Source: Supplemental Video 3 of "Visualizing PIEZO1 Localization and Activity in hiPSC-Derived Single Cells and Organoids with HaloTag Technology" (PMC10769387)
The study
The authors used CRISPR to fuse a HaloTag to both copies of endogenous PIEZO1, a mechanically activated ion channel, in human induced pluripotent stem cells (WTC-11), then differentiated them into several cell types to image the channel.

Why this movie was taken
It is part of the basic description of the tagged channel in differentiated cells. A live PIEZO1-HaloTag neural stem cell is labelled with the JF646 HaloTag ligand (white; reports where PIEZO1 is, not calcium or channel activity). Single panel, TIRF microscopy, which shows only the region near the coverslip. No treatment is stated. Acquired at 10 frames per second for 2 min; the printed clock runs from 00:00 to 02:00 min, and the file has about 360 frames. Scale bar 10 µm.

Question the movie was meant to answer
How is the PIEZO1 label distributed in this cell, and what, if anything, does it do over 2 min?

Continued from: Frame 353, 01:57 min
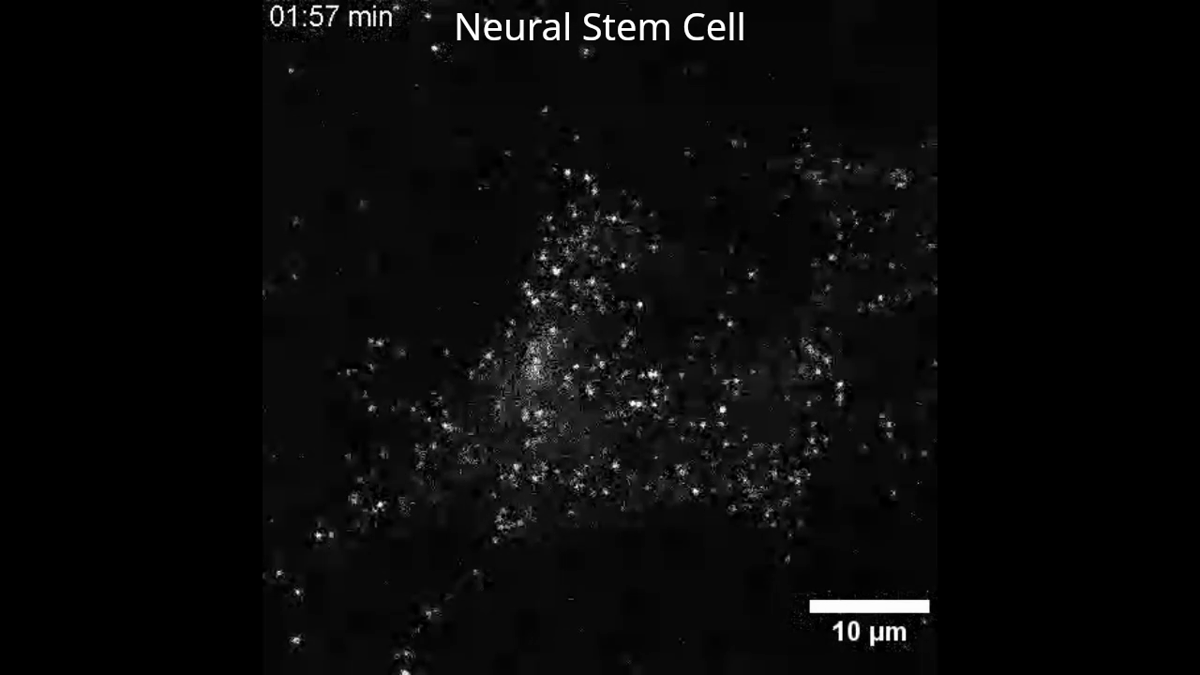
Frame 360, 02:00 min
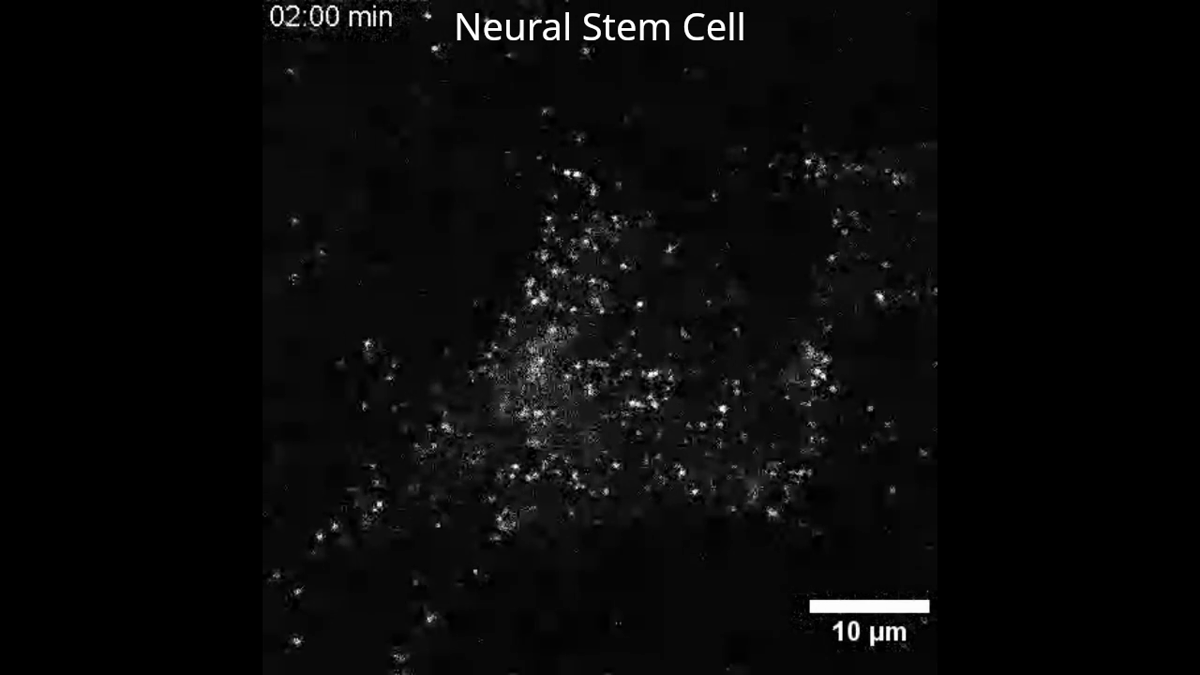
Over the last three seconds the cell keeps both PIEZO1 populations: the short row beside the soma, the group next to it, and the lone puncta facing the lamella and the protrusion hold their sites, while most channels around them still regroup. Puncta remain gathered at the lamella's far side. Such gathering fits mobile channels meeting or pausing in a confining membrane region, though signal fluctuation could contribute. The soma-margin haze changes little, as expected of a compartment that stays where it is.

Sparse puncta remain along the presumed longer extension of the short process. The lamella-side process stays withdrawn, and label still occupies the fan and the filled notch beside the long process.

Across two minutes, the cell displays PIEZO1 as puncta over its ventral surface and processes: most move locally, a minority sit at persistent sites, and the channel does not stream to one pole. The cell's contact with the coverslip is not fixed, however; it withdraws on the lamella side and at one corner of the protrusion and spreads beside the long process. The label gives no evidence of when these channels open.

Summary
PIEZO1 is a trimeric, membrane-curving cation channel. From other work, it opens under membrane tension. Here HaloTag labelling reports its location only. The neural stem cell spreads PIEZO1 as hundreds of puncta over its ventral surface, a broad protrusion and its processes, with haze near one soma margin (00:00). Most puncta change position within seconds, without sustained flow. Lateral diffusion is the likely cause (about 0.067 µm²/s in mouse neural stem cells, PMC6685976), with vesicle traffic and dye blinking as possible contributors.

A minority stays put. A spot at the base of the long process and a short row beside the soma hold their sites for all two minutes, though parts of the row weaken and recover; other puncta stop and stay from about 00:29 and 01:36.

The cell also remodels its edges. A stubby process on the lamella side shortens from about 9 to 4 or 5 µm, fastest between 00:27 and 00:42. One margin of the protrusion withdraws about 3 µm soon after 01:14, and label spreads beside the long process, mainly after 01:27. Label under the cell falls to about 28% while specks on the glass do not dim, consistent with dye bleaching, though loss from the TIRF layer could contribute.

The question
The movie answers partly. Distribution is clear: scattered puncta across the ventral soma, protrusion and processes, plus haze at one soma margin (00:00, 00:27, 00:57). Behaviour is clear in outline: most puncta rearrange, some sites persist (00:05 to 02:00), and the labelled outline shifts as edges withdraw and spread. Compression prevents reliable tracking, so diffusion rates, mobile fractions and cluster sizes remain unknown. Specks on bare glass mean some stationary spots may not be PIEZO1. One cell, without a membrane marker or activity reporter, cannot show typicality or channel opening.

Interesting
1. Persistent sites keep label while neighbours move, and mobile puncta sometimes stop and stay (00:29, 01:36). Adhesions or cytoskeleton may tether channels there; docked vesicles or stuck ligand could look similar. Sites that lasted almost the whole movie were seen under the cell but not on a similar area of bare glass. Confidence is high for persistence and low for cause. Track the uncompressed data, co-image paxillin, actin and clathrin, and label untagged cells.

2. The cell withdraws on one side and spreads on another. A static punctum at the protrusion's corner vanishes at about 01:14, just before that margin pulls in, as if an attachment let go. In keratinocytes, PIEZO1 gathers at the rear and promotes retraction (PMC8577841); here the withdrawing process shows no prior enrichment. Confidence is moderate to high for the label's withdrawal, low for any role of PIEZO1. Add a membrane dye, paxillin and a calcium reporter.

3. Thin processes fill and empty with puncta: the side branch between 00:42 and 01:12, the short process between 01:42 and 01:52. Channels may diffuse in and out, or processes may lift from the coverslip. Confidence is moderate for changing signal, low for mechanism. Image a membrane dye in three dimensions.

